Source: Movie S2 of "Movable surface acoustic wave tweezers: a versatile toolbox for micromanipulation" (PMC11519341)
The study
The authors build surface acoustic wave tweezers in which the wave-generating chip (lithium niobate with electrodes) sits on a motorised XY table and is joined to a separate, fixed liquid-filled microchannel only by a thin fluid layer, so the acoustic field can be moved relative to the channel. They test it on particles, bubbles, droplets, cells and small organisms.

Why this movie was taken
It belongs to the tests on cancer cells. The opening card reads "Cancer Cell Manipulation ... Rotation". The cells are most likely Caco-2 (human colorectal adenocarcinoma), used in the matching figure at 9.8 W input power; the movie itself does not name them. The cells are unlabelled and seen by light microscopy with a colour camera; colours report no marker. Text above the image gives the state of the acoustic field (e.g. "Acoustic Field ON"). A single image panel is seen in the last frame; the cards are not data. Frame interval and scale are not stated.

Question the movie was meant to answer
How do the position and orientation of cells or a cell cluster behave under the acoustic field?

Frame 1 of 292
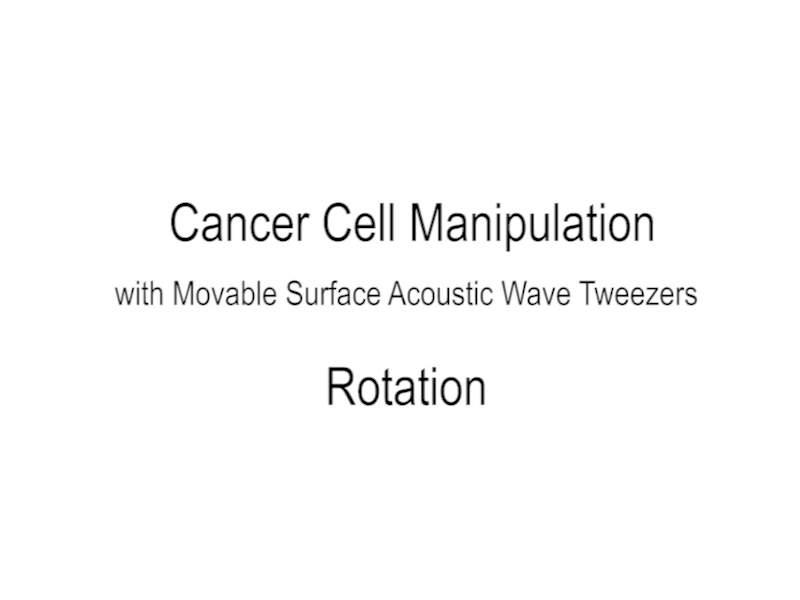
The system is a suspension of cancer cells, most likely Caco-2 colorectal adenocarcinoma cells, in a liquid-filled microchannel above a movable sound source. Caco-2 cells are epithelial: in culture they normally spread on a surface and join their neighbours through E-cadherin junctions and tight junctions. Once detached, such cells round up as cortical actomyosin tension takes over, and those that keep or re-form adhesions stay together as clusters. Suspended cells have no traction, so any quick travel or turning should be passive, imposed by the fluid and the sound.

In other acoustofluidic work, cells slightly denser and stiffer than their medium are usually pushed by radiation force toward pressure nodes, while acoustic streaming drags them along and can apply a torque. An irregular cluster should reveal turning better than a round single cell, because its outline gives it a visible orientation. The experiment asks whether the field can set position and orientation, and a cluster that turns as one piece would also show that its cell–cell contacts withstand the load.

The state of the cells is still unknown: this frame is a title card announcing "Rotation", with no cells shown, so it gives no evidence yet of their shape, grouping, viability or motion.

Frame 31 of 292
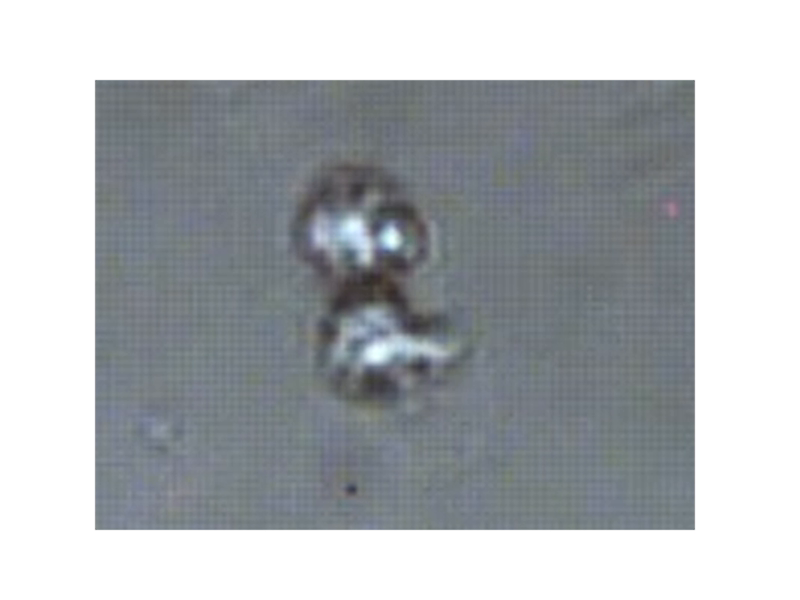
The cancer cells appear as a small suspended cluster: two main rounded bodies joined end to end at a narrow waist, with a smaller round lobe against one of them. Their highly refractile, domed look fits detached cells whose cortical tension has pulled them toward spheres. Each body keeps its own curvature, so the contact has not flattened and spread as it does in a mature epithelial aggregate. The cells are probably held by a limited patch of cadherin adhesion, by incomplete separation on detachment, or simply by stickiness; a single image cannot say which.

The small lobe could be a third cell, a large bleb or an apoptotic fragment. The other body carries a tapered side projection, perhaps a remnant of spread membrane or attached debris, so viability is uncertain.

The elongated, lopsided outline gives the cluster a readable long axis for judging rotation. No field state is labelled here and this is the first view of the cells, so it serves as the starting orientation, with no motion yet shown.

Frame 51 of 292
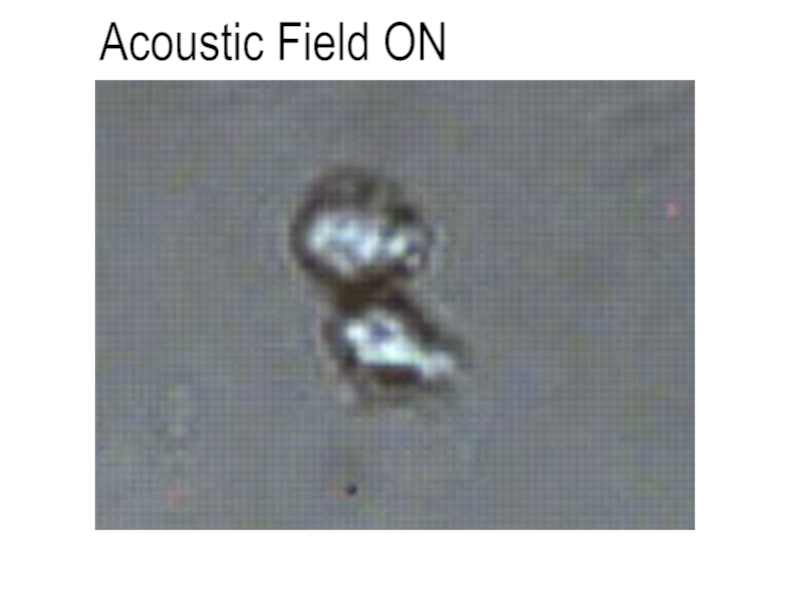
The joined cells begin to turn gradually and almost in place. The field is labelled on from the second distinct view of them, and turning is already visible from there. The cell with the side projection changes most: its projection swings from sideways to obliquely away from its partner, and the body's profile shortens and becomes more wedge-like. Meanwhile the small lobe on the rounder cell shifts outward, and its single bright centre breaks up into a small ring with bright granules near the rim. A purely in-plane turn would preserve these profiles, so the cluster is probably also rolling out of the image plane; some focus change or flexing at the waist could contribute.

The passive-looking change fits a torque from acoustic streaming or uneven radiation force on a lopsided body, though these frames cannot separate the two. A small particle beside the pair also starts to drift, so the surrounding fluid is probably moving. An active shape change by the cells is less likely but not excluded. The waist persists throughout, so the contact has withstood the load so far, whatever holds it.

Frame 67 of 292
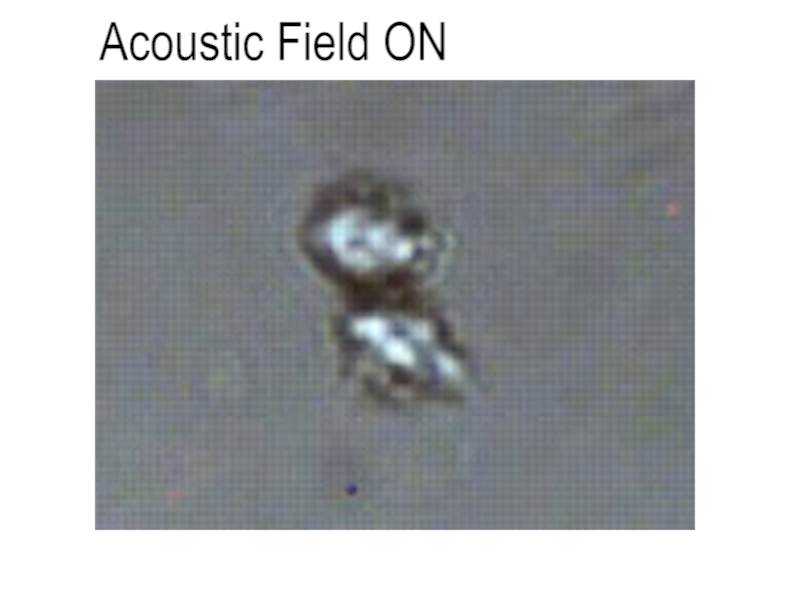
The joined cells keep turning passively under the field, and the motion now looks more like a roll than a swing. The line joining the two bodies barely changes direction, yet each shows a different face. On the rounder cell, the small ring-like bleb or vesicle shifts further outward until it stands at the rim. On its partner, the projection folds closer to the body, and a rough, granular surface comes into view on the side away from the contact. The dark band at the waist broadens, probably because the contact is seen from a new angle, though slight bending there is possible.

The nearby particle drifts toward the cluster and past the fixed background, widening into a faint ring as it leaves the focal plane. It moves relative to the cells, which a shift of the camera could not produce. The drift fits acoustic streaming with some vertical flow, whose shear could roll a lopsided pair, but radiation force could also move the particle. The cells shift only slightly and stay joined, with no visible rupture.

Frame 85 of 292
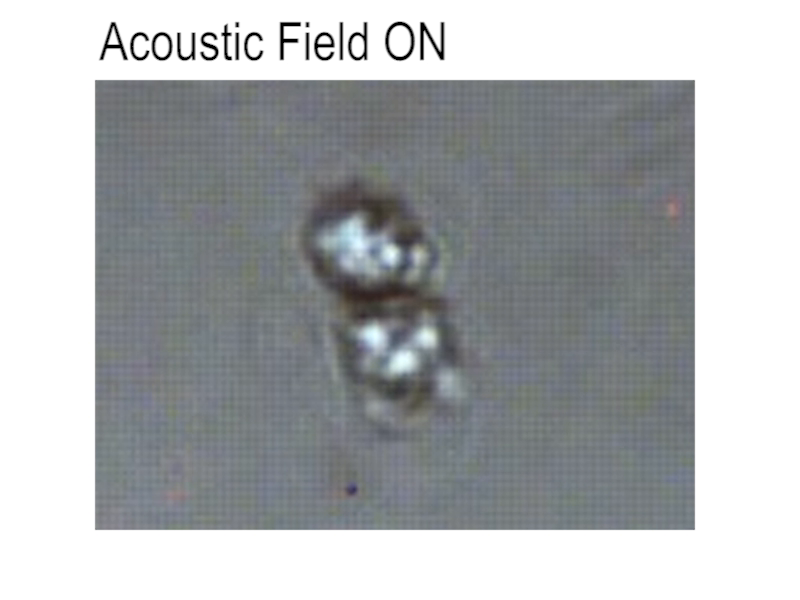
The joined cells keep rolling as one unit under the field, slowly at first and then more clearly toward the end of the interval. The rounder cell's ring-like vesicle, which had stood out at the rim, moves back within the cell's outline. That is what a surface feature should do as it passes the side of a body turning about the pair's long axis. Its partner turns too: the pointed projection foreshortens into a blurred knob, probably swinging out of the focal plane, while the body looks longer and blockier.

A pale, thin-edged lobe emerges at this cell's free end. It could be a bleb, membrane free of dense contents, rotated into view or newly inflated. Because both cells change together, rotation is the simpler reading.

The dark waist narrows to a thin seam, which supports the earlier view that its broadening came from viewing angle. The contact still holds, and the long axis changes little, so the torque is mainly rolling the pair.

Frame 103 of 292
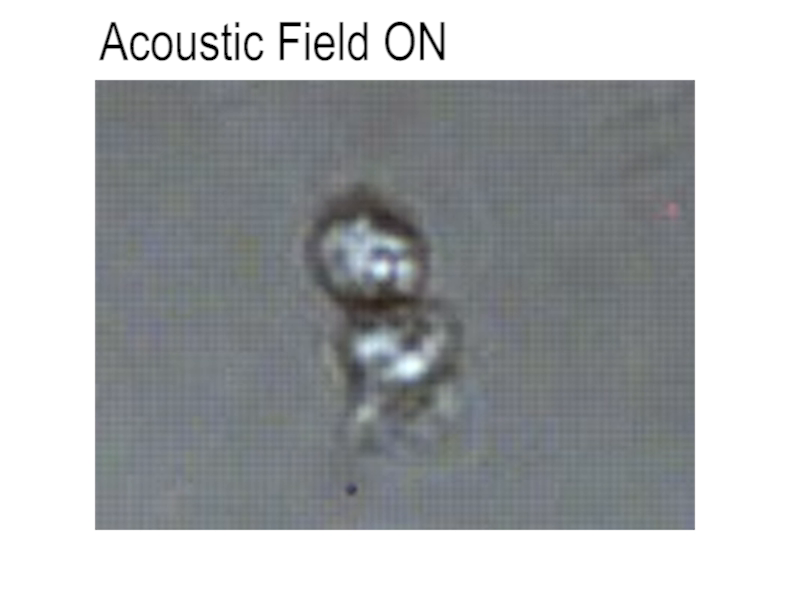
The field keeps rolling the joined cells at a slow, fairly steady pace, with little travel. The rounder cell's ring-like vesicle continues inward from the rim, and the cell's outline becomes more nearly circular, as expected if a slightly elongated cell is turning to present a different face.

Its partner changes most at the free end. The pale lobe seen earlier as a smooth dome becomes a faint, ragged fringe with a small bright spot on one side, while the knob-like projection opposite fades. This weakens the idea of a single smooth bleb. Several small blebs, membrane remnants or attached debris now seem at least as likely. That end is also blurring while the rounder cell stays fairly crisp, so the pair is probably tilting end to end as well as rolling; fresh blebbing or membrane damage cannot be excluded.

The contact persists as a dark seam, so the pair still carries the load together.

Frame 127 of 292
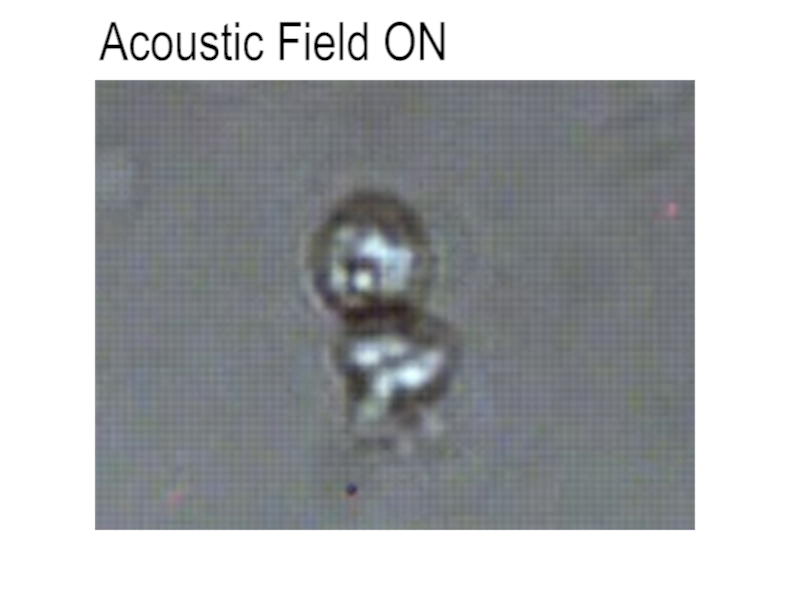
The field keeps rolling the pair, and the rounder cell gives the clearest evidence. Its ring-like vesicle or bleb, after coming in from the rim, now crosses the face toward the opposite side while edging toward the contact. The steady sideways passage fits continued rotation about the long axis, and the shift toward the partner adds a tilt. Vesicle movement inside the cell is possible, but the cell's whole bright pattern changes with it.

The partner's ragged free end draws closer to its body and its profile shortens into a wedge, probably through foreshortening as the pair tilts rather than active retraction. Its main bright patches barely move sideways, so perfectly rigid turning is not proven. Those patches are partly refracted light and mark the surface poorly, but some twist at the contact remains possible.

The dark waist thickens again, as it did earlier in the roll, and the cells stay joined without obvious swelling or rupture. The pair hardly travels, so the field is mainly changing its orientation.

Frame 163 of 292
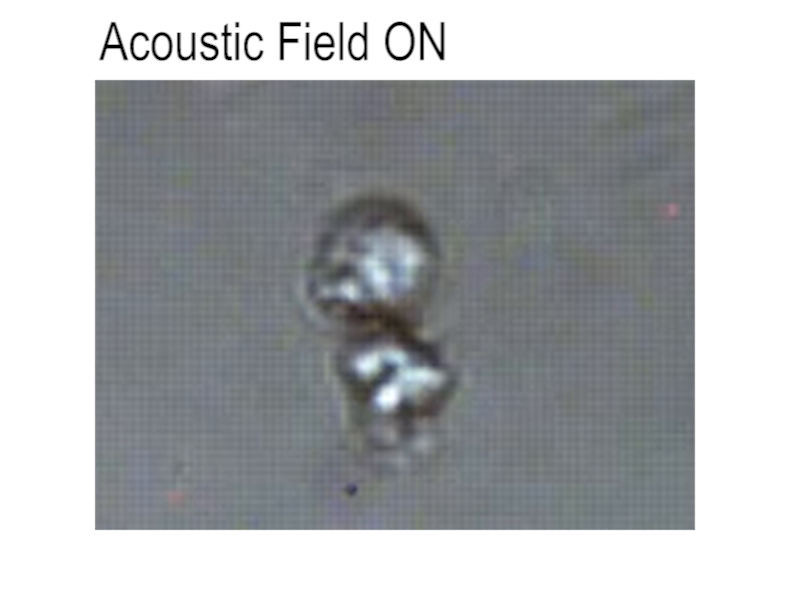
The field is still rolling the pair, now slowly and without reversing. The rounder cell's ring-like vesicle keeps moving toward the side of the cell and the contact, while a second bright granule appears farther out beside it. This ordered passage of several features favours whole-cell turning over one vesicle moving inside.

The partner turns with it. Its side narrows to a sharper point, its shoulder draws away from the contact, and the pale strip at its free end gives way to a small group of rounded, clear lobes. These look more like a few blebs or membrane remnants than a ragged fringe, but dying-cell fragments remain possible.

The waist looks more oblique and more deeply notched on the pointed side. A new viewing angle probably explains this, though slight bending or peeling at the contact edge cannot be excluded; the cells remain joined.

Two faint, out-of-focus bodies drift through while the pair barely travels: one crosses a corner of the field and leaves early on, and another emerges beside the rounder cell and moves slowly away. Fluid is therefore probably flowing past a pair held in place by a trapping force or by touching the channel floor, as torque turns it.

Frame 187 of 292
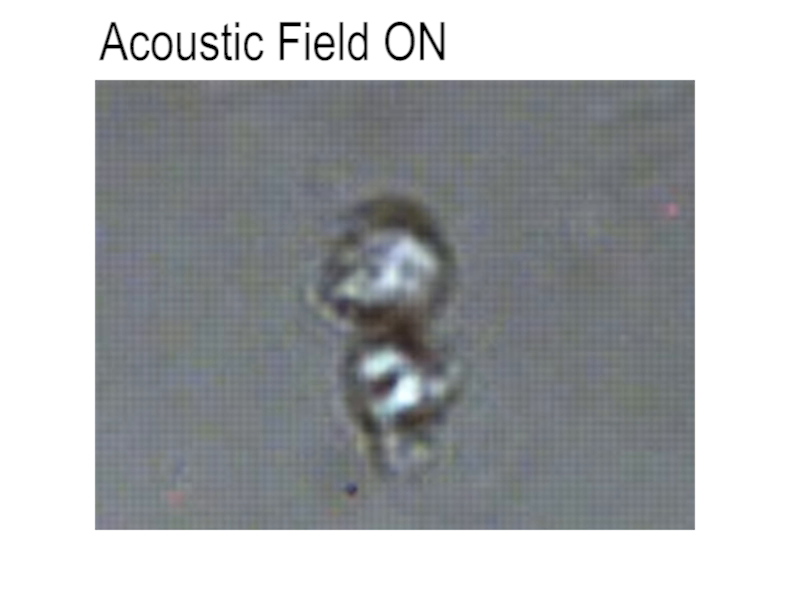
The field keeps rolling the pair slowly in the same sense. The rounder cell's vesicle reaches the rim near the contact, where its bright signal fades and a small corner remains on the outline, while the second granule behind it dims later. This sequence fits features turning out of view; vesicle loss is possible but less likely. The pair also swings in the image plane, its long axis turning by about 5°, so the motion is not a pure roll.

The partner's side point dims into a blurred knob, probably as it leaves the focal plane. Its clear lobes at the free end gather into a narrower, tapered extension with a sharper edge continuous with the cell body. That favours attached blebs or a membrane remnant over loose debris, although this end may simply be tilting into focus.

The waist becomes broader and less oblique instead of opening, so the earlier possible peeling has not progressed. An out-of-focus body drifts away, outpacing the pair's slight shift in the same direction. This fits streaming past cells restrained by trapping or the channel floor.

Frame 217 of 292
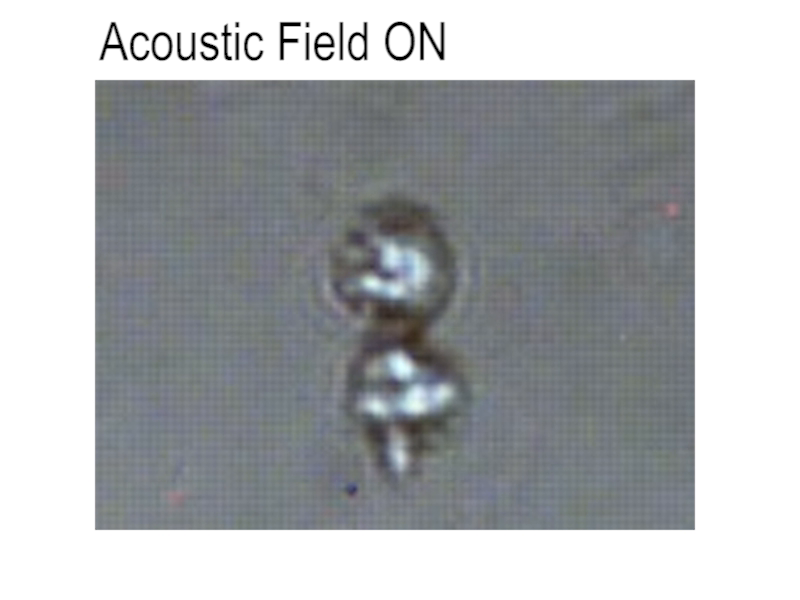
The field keeps turning the pair gradually and almost in place, and the clearest new evidence comes from the partner's free end. Its pale extension narrows steadily into a sharp, tapered spike with a bright core. A thin flap of membrane turning edge-on would look like this, as would a stiff process tilting into focus, perhaps left over from when the cell was spread. Either fits better than the cluster of rounded blebs I favoured earlier, though attached debris is still possible.

The partner broadens above the spike as its blurred side knob becomes a bright bulge within the cell outline, probably by rotating into focus rather than by swelling. The rounder cell loses its corner near the contact and becomes more circular, while dark granules come into view along that side. These changes fit continued rolling, but no single mark is clear enough to confirm its direction.

The waist tightens and becomes crisper without opening, so the adhesion still holds.

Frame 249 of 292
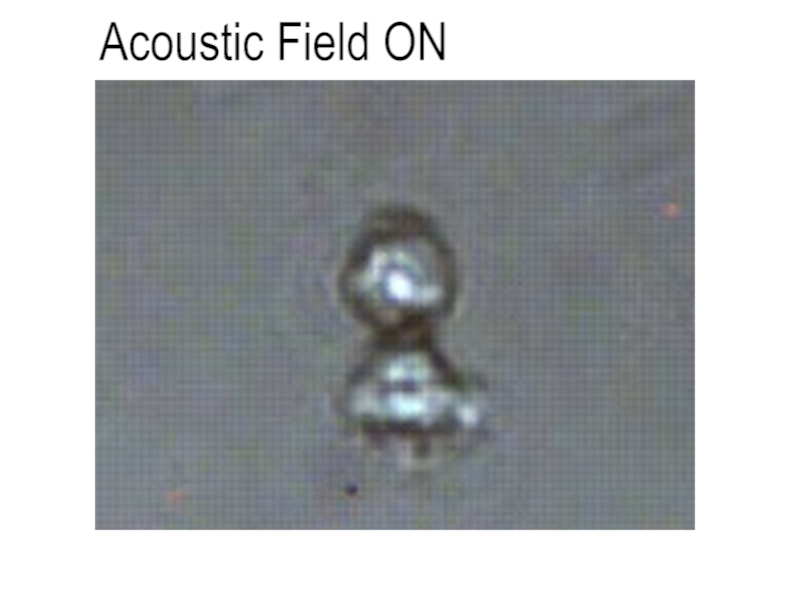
The field keeps turning the joined cells almost in place, and the partner now shows two appendages trading prominence. The spike at its free end loses its bright core, shortens and fades into a faint, ragged fringe. Meanwhile the bulge on its side extends past the outline as a blunt projection with a bright tip. Most of this exchange comes early, and the later change is slower. Coordinated loss and gain fits one body rolling and tilting better than separate retraction and blebbing, though a new bleb is not excluded. The side projection could be the one seen at the start coming round again, but its identity cannot be traced.

The rounder cell turns too: its dark granules move along the rim toward the contact and disappear, and its profile shrinks slightly. That shift toward the contact suggests tilt as well as roll. The spike's fading into a fringe slightly favours a thin flap over a stiff process. The dark waist persists, so adhesion still carries the torque.

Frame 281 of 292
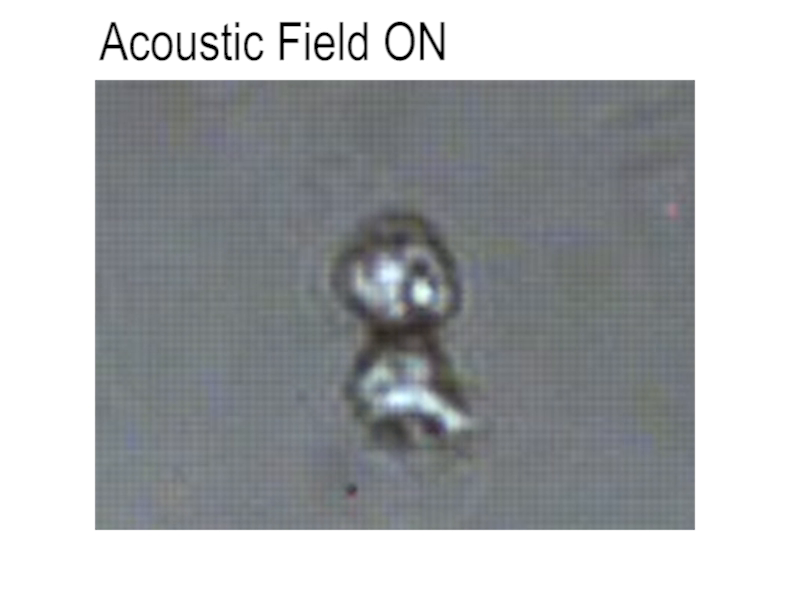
The field keeps rolling the joined cells in place at a fairly even pace. On the rounder cell, the brightest spot travels from mid-face toward the side where the partner's projection lies, and a dark-centred, ring-like structure becomes distinct beside it. This is opposite to the way the earlier vesicle crossed the face. The roll need not have reversed: in a transparent turning cell, features on the near and far surfaces move in opposite directions. The structure could be the earlier vesicle returning along the other surface, though its identity cannot be traced across the gap. The dark cap at that cell's free pole lightens and granules show through, so some tilt or focus change probably accompanies the roll.

The partner's blunt projection loses its separate bright tip and becomes a tapered ridge, continuous with the cell body and angled away from the contact. That continuity favours a fold or process of the cell's own surface, making the new bleb I left open less likely. The cell now looks much as it did soon after the field was labelled on, as expected near the end of a full turn. The fringe at its free end shrinks into a dark, shallow recess, probably by turning away.

The waist broadens a little but does not open. The contact has therefore withstood the torque so far, although intact shape alone does not prove viability.

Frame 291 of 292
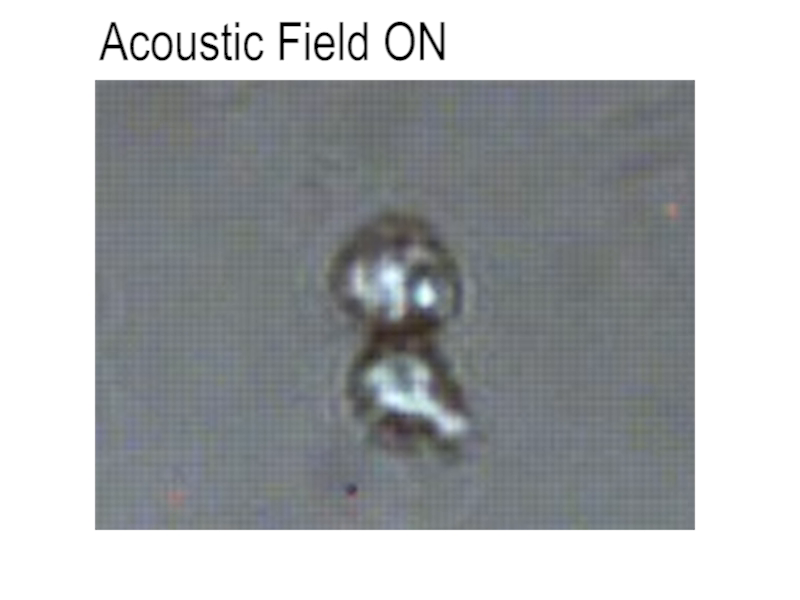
The field is still rolling the joined cells gradually, with almost no travel. Most of the change is in the partner cell: its tapered ridge shortens, steepens and ends more bluntly, while the shallow recess beside it fills with a darker, granular surface. A fold foreshortening as a new part of the cell turns into view explains both; active retraction is possible but less likely. The rounder cell's ring-like structure and bright spot hardly shift, though its free pole turns greyer and less sharp, so a little tilt or focus change probably adds to the roll.

The rounder cell now closely resembles its first view, while the partner resembles a view about 16–20 frames after that. The pair has thus made about one full turn, but its two halves do not return quite together; slight twist at the waist or a changed tilt could explain the offset. The waist looks slightly darker and longer but stays closed, so the contact has held to the end of the recording, with no visible rupture.

Overall, the pair has drifted by only about half a cell diameter and its long axis has swung by about 15° while its faces kept changing, which fits a sustained acoustic torque on a restrained pair. Without a labelled field-off comparison, that cause remains an inference, and adhesion type and viability remain untested.

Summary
The movie shows two joined, detached cells, most likely Caco-2, being turned, probably passively by fluid and sound. Each keeps its own rounded curvature and meets its partner at a narrow waist. The only unlabelled view is a single still (frames 31–32); the field is labelled on from frame 33. The pair then rolls mainly about its long axis, with some tilt. A ring-like vesicle or bleb on the rounder cell stands at the rim by frame 67, crosses the face near 110–127 and reaches the opposite side by about 165–187; from about 205 to the end, features move back the other way, as they should on the far surface of a transparent turning cell. The partner's side projection fades, a spike stands out at its free end by 217, then the spike recedes as a side projection returns. By 291 the partner closely resembles its view near frames 47–51, and the rounder cell resembles its view at 31. The pair has therefore made about one full turn, in roughly 240–250 frames by the partner and 260 or slightly more by the rounder cell. The pair also drifts by about half a cell diameter and its long axis swings by about 15° in the image. The waist stays closed throughout.

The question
The movie answers this partly. Under the field, the cluster stays close to one place and keeps roughly the same long-axis direction while it rolls through about a full turn; frames 67, 127, 217 and 291 show this best. Out-of-focus bodies drift past (31–91, 119–149 and about 137–235), on average some ten or more times faster than the pair. They move relative to the cells, so camera motion cannot explain them; they suggest streaming around a restrained pair. In other acoustic devices, streaming vortices roll cells out of the image plane (PMC4814581, PMC12471655). Rotation of the whole pair is well supported, but its rate in real time and exact axis are not. There is no labelled field-off period, so I cannot show that the field starts or stops the turning, nor separate streaming from radiation torque. Channel-floor contact could also restrain the pair.

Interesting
- *A narrow contact survives the torque, perhaps with a little twist.* The waist changes apparent width but never opens, perhaps because of cadherin adhesion, an unfinished division or simple stickiness. I am confident that it holds, but not why. The partner returns to its starting view about 16–20 frames before the rounder cell, some 25–30° of roll. Twist at the waist or a changed tilt could explain this; I cannot choose between them. Calcium chelation, E-cadherin blocking and midbody staining would test the contact, and three-dimensional imaging of surface beads would test twist.

- *The partners differ.* One cell is round; the other carries a spike, a side projection and a granular end. The projections could be retraction remnants, blebs or signs of dying. The side projection's return after one turn makes a lasting structure likely; viability is unknown. Membrane and actin dyes, with annexin V and propidium iodide before and after exposure, would test this.

- *A ring-like structure travels with the rounder cell.* It could be a surface bleb, a vacuole or, speculatively, a vacuolar apical compartment, since similar structures appear in Caco-2 monolayers when calcium depletion disrupts polarity (PMC13547361). That it moves with the cell is likely; its identity is very uncertain. Staining for F-actin and villin, with confocal sections, would identify it.

